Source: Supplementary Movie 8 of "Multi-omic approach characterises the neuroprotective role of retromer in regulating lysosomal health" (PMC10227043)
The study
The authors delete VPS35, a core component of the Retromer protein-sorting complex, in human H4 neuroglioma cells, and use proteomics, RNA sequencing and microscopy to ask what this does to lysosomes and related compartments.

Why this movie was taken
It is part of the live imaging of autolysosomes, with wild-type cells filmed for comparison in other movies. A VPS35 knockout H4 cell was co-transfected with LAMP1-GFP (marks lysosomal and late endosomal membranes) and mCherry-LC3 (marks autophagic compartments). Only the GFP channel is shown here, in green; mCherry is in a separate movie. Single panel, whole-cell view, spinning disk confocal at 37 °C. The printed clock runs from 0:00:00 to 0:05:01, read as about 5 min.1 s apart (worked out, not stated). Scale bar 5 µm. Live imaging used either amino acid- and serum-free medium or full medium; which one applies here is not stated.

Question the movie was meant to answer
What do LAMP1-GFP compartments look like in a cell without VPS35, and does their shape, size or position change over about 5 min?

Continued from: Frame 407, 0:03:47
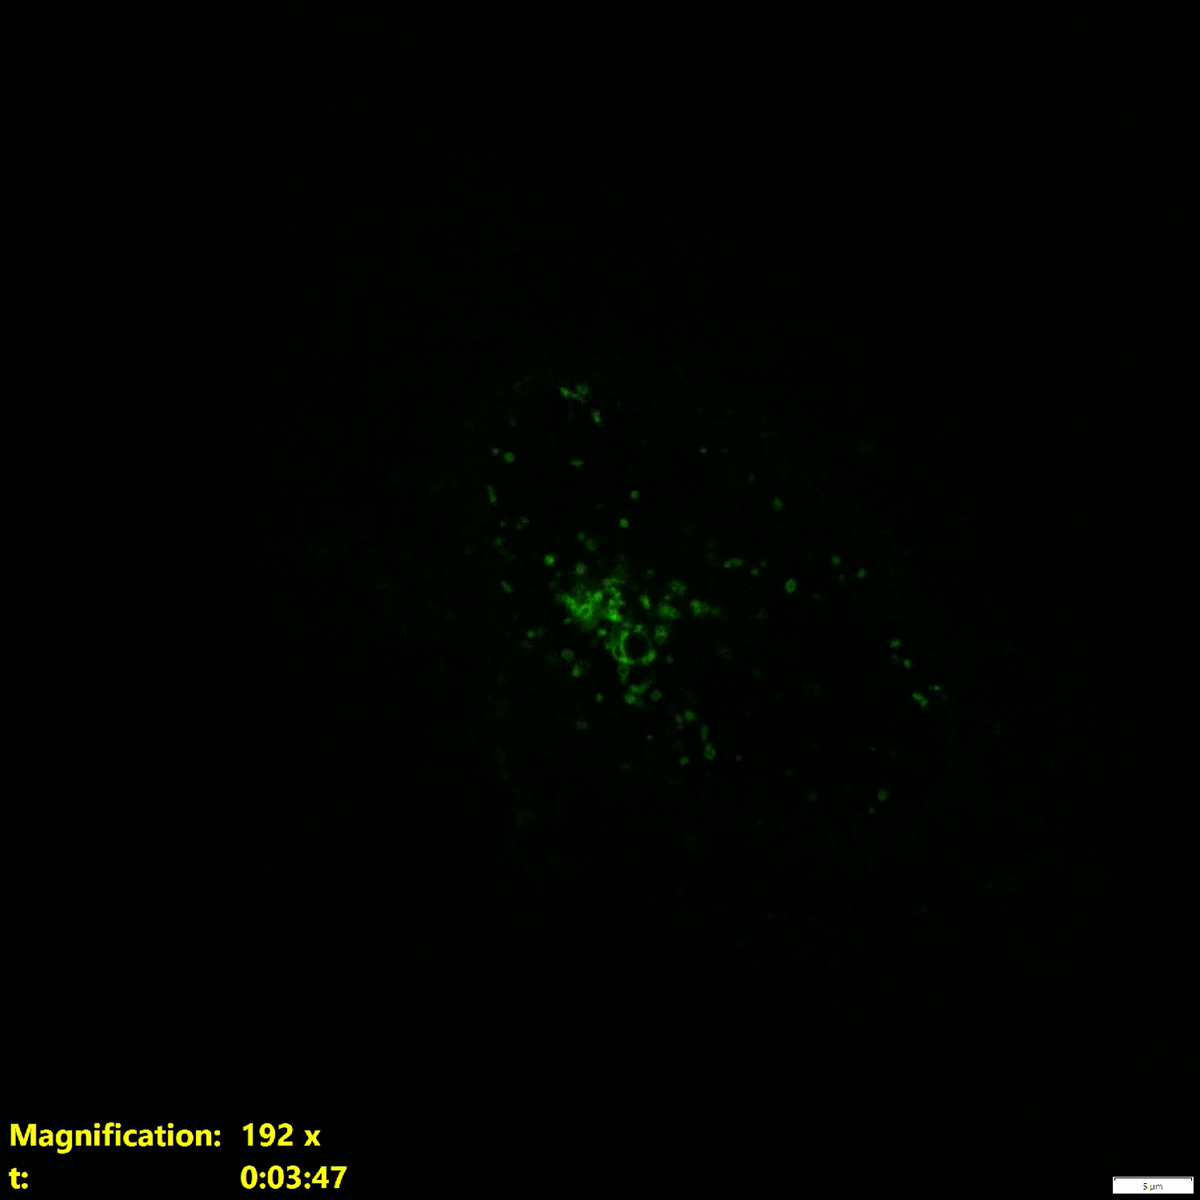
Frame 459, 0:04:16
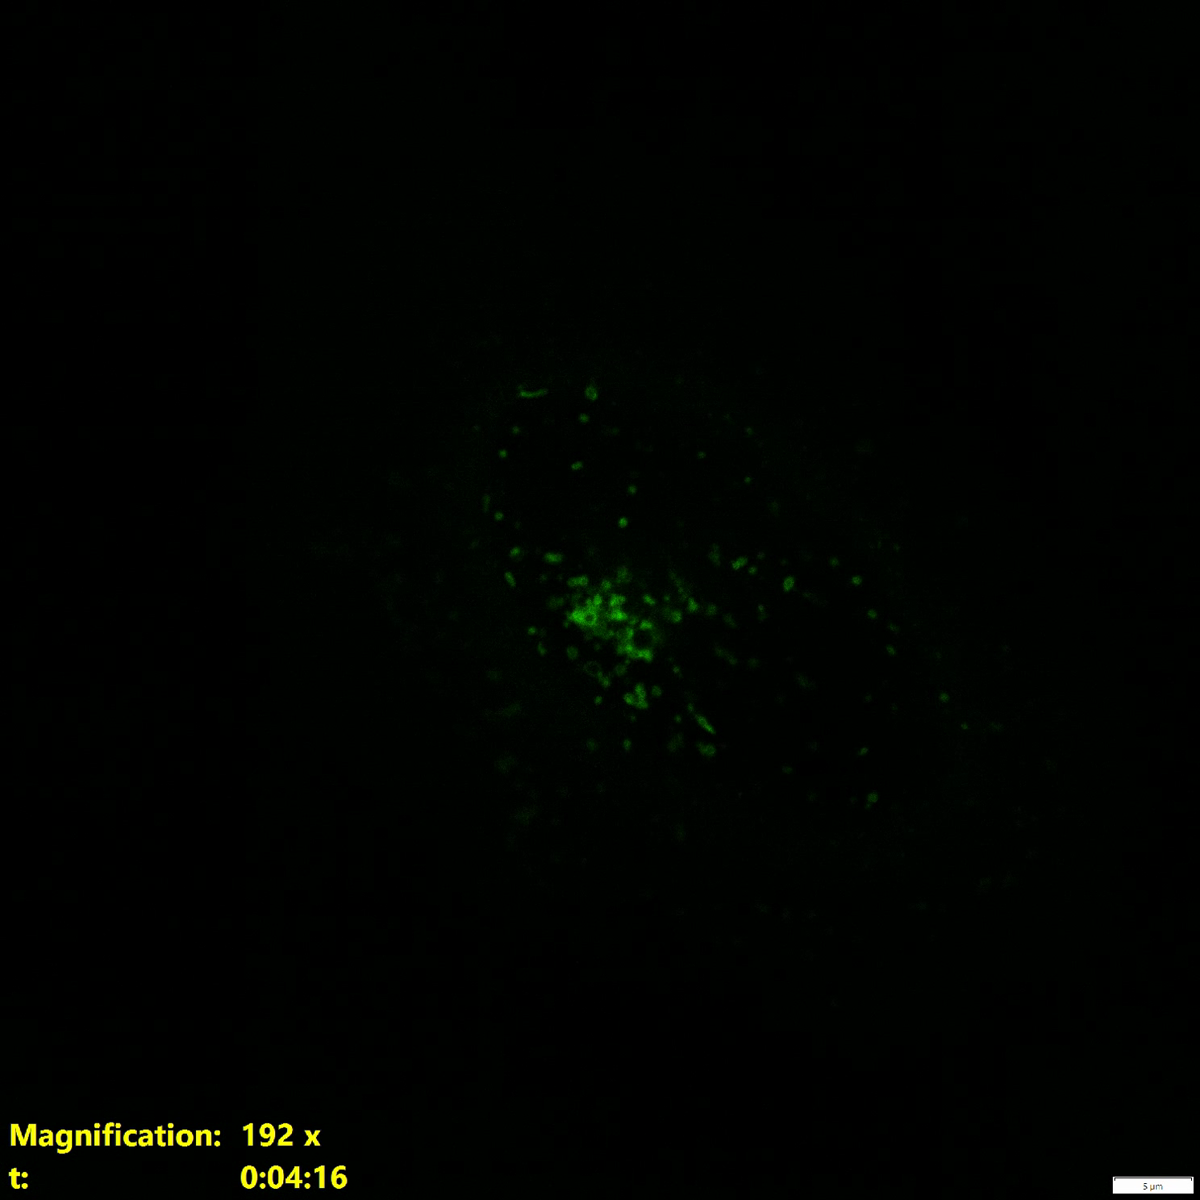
Below the cluster, a rod of LAMP1 membrane roughly 2 µm long now lies where separate lysosomes were strung in a row. The puncta there are still distinct at 4:02. The rod appears by about 4:06 and then keeps its shape and place for about 9 s, while a rounded body stays just beyond its end. This lasts too long for motion smear, so it is probably a lysosome drawn out along a microtubule, though tightly packed neighbours would look similar. No fragment is seen to leave.

The vacuole keeps its round profile until about 4:11, then shows a narrower dark lumen and a thicker, less even rim, brightest along its lower margin. True shrinkage in 5 s is possible, but optical sectioning nearer its cap is likelier, since its lumen also looks hazier, its neighbouring rings blur and faint bodies appear elsewhere. On the lower flank, lysosomes regroup into a compact V, again like tethered neighbours. The outer ringed lysosome stays put. In the opposite periphery a rod of 1.5 to 2 µm persists through the whole interval beside a separate ring, bending and shifting slightly. A rod that keeps its length for half a minute is probably one tubular lysosome.

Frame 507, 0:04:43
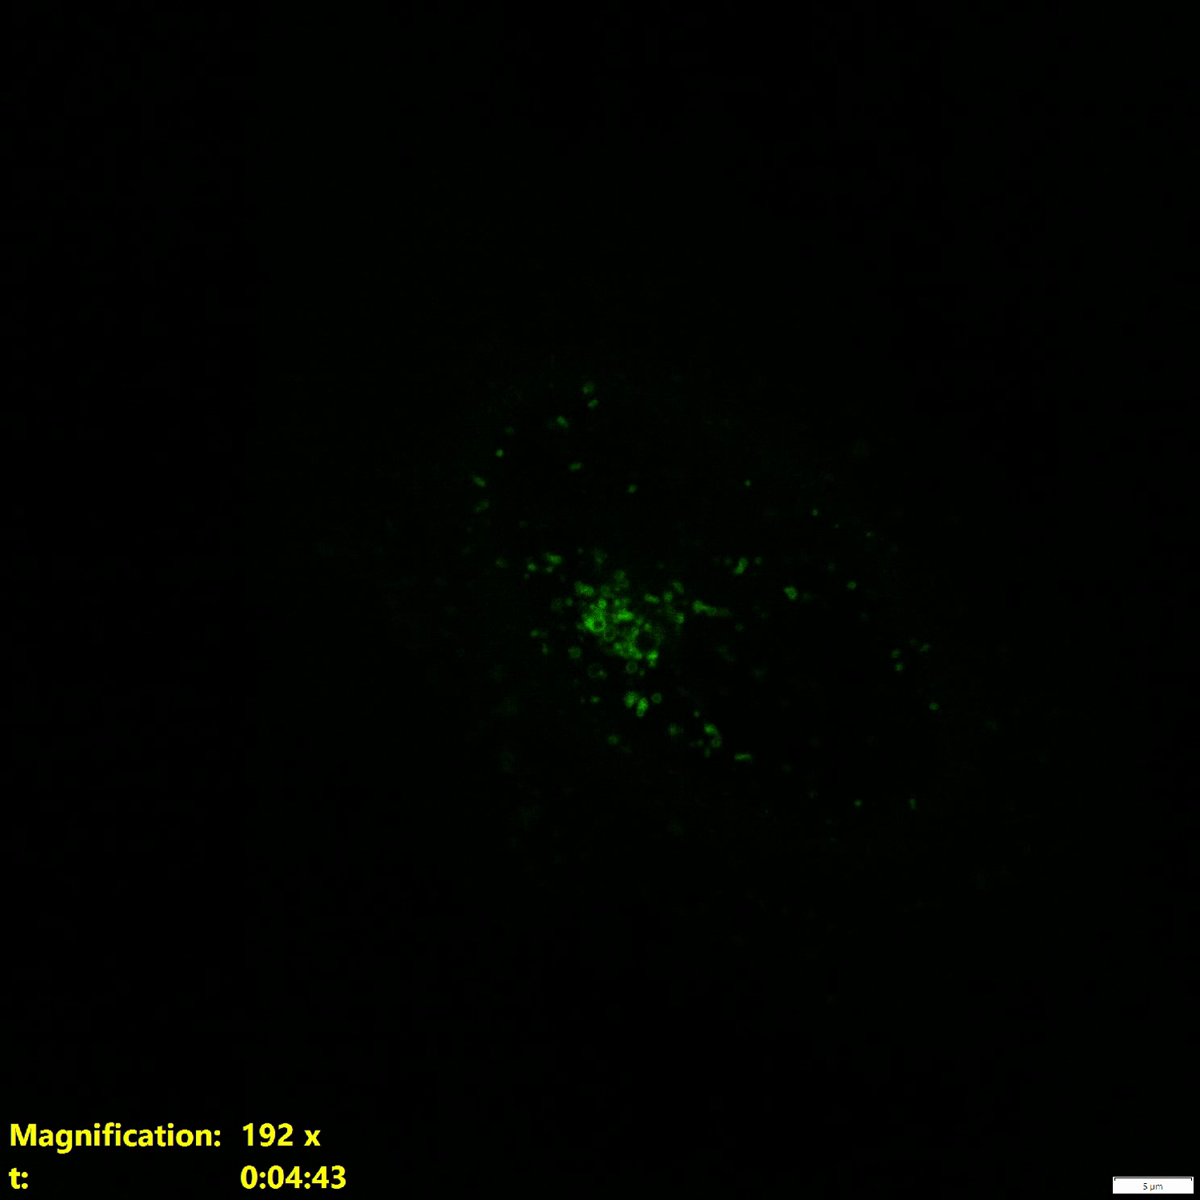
A tubule-like lysosome below the cluster appears to divide. The rod draws out into a continuous line of LAMP1 membrane about 3.5 µm long by 4:20; within about a second the line parts. A thin stretch of roughly 2 µm is left behind, while a brighter rod runs outward past the rounded body, covering about 1.6 µm from 4:21 to 4:26, and nearly stops. At about 0.3 µm/s, this fits a kinesin-driven run. Scission of a tubule under motor tension would look like this, making it a strong candidate for fission; a separate rod sliding off the end of its neighbour would also fit. The runner touches the rounded body at 4:24 to 4:25 and is clear of it by 4:26. The stretch left behind thickens into a rod and packs against the rounded body by 4:43.

The vacuole's dark lumen widens briefly near 4:21 but then stays narrower and hazier, about 1.7 µm, to the end. Haze in the lumen favours an optical section away from its middle over true shrinkage. A small rod grows on its lower rim from about 4:20, reaching about 1 µm by 4:31 and shortening after 4:40, either a docked lysosome or a short tubule.

The lower-flank V loosens into adjoining bodies and a small ring, again favouring tethered neighbours. Late, after 4:39, a body facing the nucleus-sized dark area shows an outward tail, about 1.5 µm in all, either a new tubule or aligned lysosomes. The opposite periphery's rod shifts about 1.7 µm by 4:27, then is lost, perhaps leaving focus.

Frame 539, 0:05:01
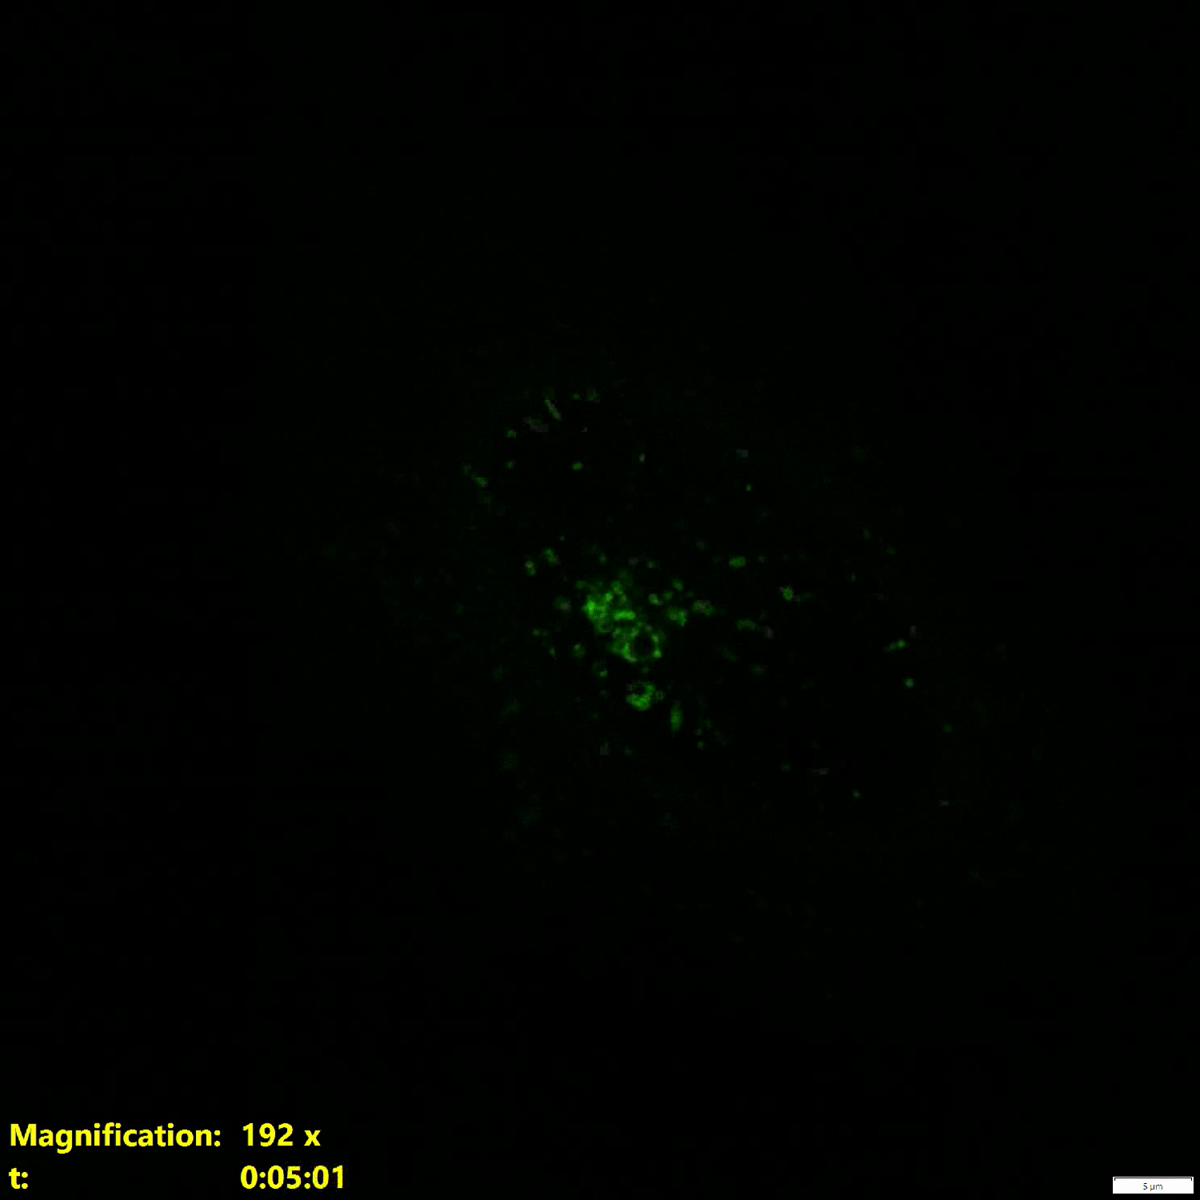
The lower-flank lysosomes briefly reach the vacuole in this VPS35-null cell, then pull back together. They pack into a bar by 4:46, while the small body on the vacuole's lower rim lengthens toward them, and by 4:49 a thin strand of LAMP1 membrane spans the roughly 2 µm between. The link weakens after 4:52 and is gone by about 4:55, leaving a bright spot on the rim and a compact clump, which at 5:01 surrounds a dark centre. A short tubule or small lysosomes in file would fit; the dark centre may be a lumen or a gap between neighbours, seen only in a degraded last image.

Facing the nucleus-sized dark area, the tail breaks into spaced bodies reaching outward over about 3 µm, favouring aligned lysosomes. Below the cluster, the outer row dims into puncta while one body lengthens in place into a rod near 2 µm after 4:52. The vacuole's wide, dark lumen returns by about 4:50, near 1.9 µm, so the earlier narrowing was probably optical.

Over five minutes, the vacuole kept its size and crept about 1.3 µm with the core toward the dark area, while marginal lysosomes changed shape, contacts and position. Loss of VPS35 leaves transport working, but fusion, fission and its effect relative to wild type remain unproven here.

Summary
Lysosomes in this VPS35-null H4 cell form a crowded core, probably held near the microtubule-organising centre, with a mobile fringe around it. LAMP1-GFP outlines a vacuole near 2 µm, smaller ringed lysosomes, and bodies too small or elongated to show a lumen. Retromer normally diverts endosomal cargo away from degradation. Its loss has not stopped transport here: peripheral lysosomes made short, interrupted runs both ways, inward at about 0.5 µm/s (0:05–0:08) and outward at about 0.3 µm/s (4:21–4:26), which fits dynein and kinesin.

At the margins, lysosomes repeatedly aligned, packed and parted. A ringed lysosome kept a stalk for about a minute (0:13–1:13), and a peripheral one extended, withdrew and regained a tail of up to about 3 µm in all (0:54–2:17). Small lysosomes crowded the vacuole by 2:52, after which its outer rim carried more LAMP1 than before. Below the cluster, a line about 3.5 µm long parted at 4:21 and its outer piece ran on. The vacuole persisted, creeping about 1.3 µm with the core. Several long-lived lysosomes across the dark area moved differently, so stage drift alone does not explain it.

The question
The movie partly answers the question. It clearly shows what the compartments look like: clustered and scattered LAMP1 rings, puncta and elongated bodies, plus one large vacuole (0:00, 0:58, 2:01). Shape and position change over five minutes, mainly at the cluster's margins: the lower-flank chain at 0:00 and 0:58 has become a compact clump by 5:01. The vacuole shows no lasting size change; its LAMP1 profile narrowed at 4:14–4:43 and recovered by 4:50, and in the companion mCherry-LC3 movie of this cell its diameter stays within about 10%. That companion also identifies the vacuole and large core rings as LC3-positive, so they are probably autolysosomes, while most peripheral bodies carry little or no LC3. In the companion wild-type movie, also with a central lysosome cluster, one ringed body holds a tubule that reaches roughly 10 µm, far longer than any seen here. With one chosen cell of each, this cannot be credited to VPS35 loss. Fusion and fission remain unproven.

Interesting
The vacuole's LAMP1 rim is thin and faint until about 2:40, then its outer side brightens about 1.5-fold after small lysosomes crowd it (2:52–3:47), without growth and while core LAMP1 does not rise. It may be an LC3-rich autolysosome acquiring LAMP1 by brief fusion, or lysosomes may lie flattened against it. Confidence: high for the brightening, low for cause. Test with dextran content mixing, z-stacks, and VPS35 rescue; RAB7 is worth imaging, because retromer loss leaves it hyperactive on lysosomes in HeLa cells (PMC5770787).

Neighbouring lysosomes join into chains and separate within seconds to tens of seconds (0:13–0:58, 3:09–4:43), suggesting reversible tethering rather than full fusion. Confidence: moderate. Photoactivating LAMP1 in one body, or loading lumens with two dyes, would reveal brief membrane or content exchange; HOPS depletion would test one candidate tether.

The peripheral tail retracts and re-forms (1:30–2:17), with only an ambiguous punctum at its tip (1:50–1:58), and one line parts at 4:21. In lysosome re-formation elsewhere, KIF5B kinesin helps drive tubules that release small LAMP1-positive proto-lysosomes by scission (PMC6697732). Short, unstable tubules here could mean that process is weakened. Confidence: moderate for tubules, low for weakened re-formation. Faster volumetric imaging with labelled microtubules and LC3, kinesin-1 inhibition, and counts in many wild-type and knockout cells in matched media would test this.

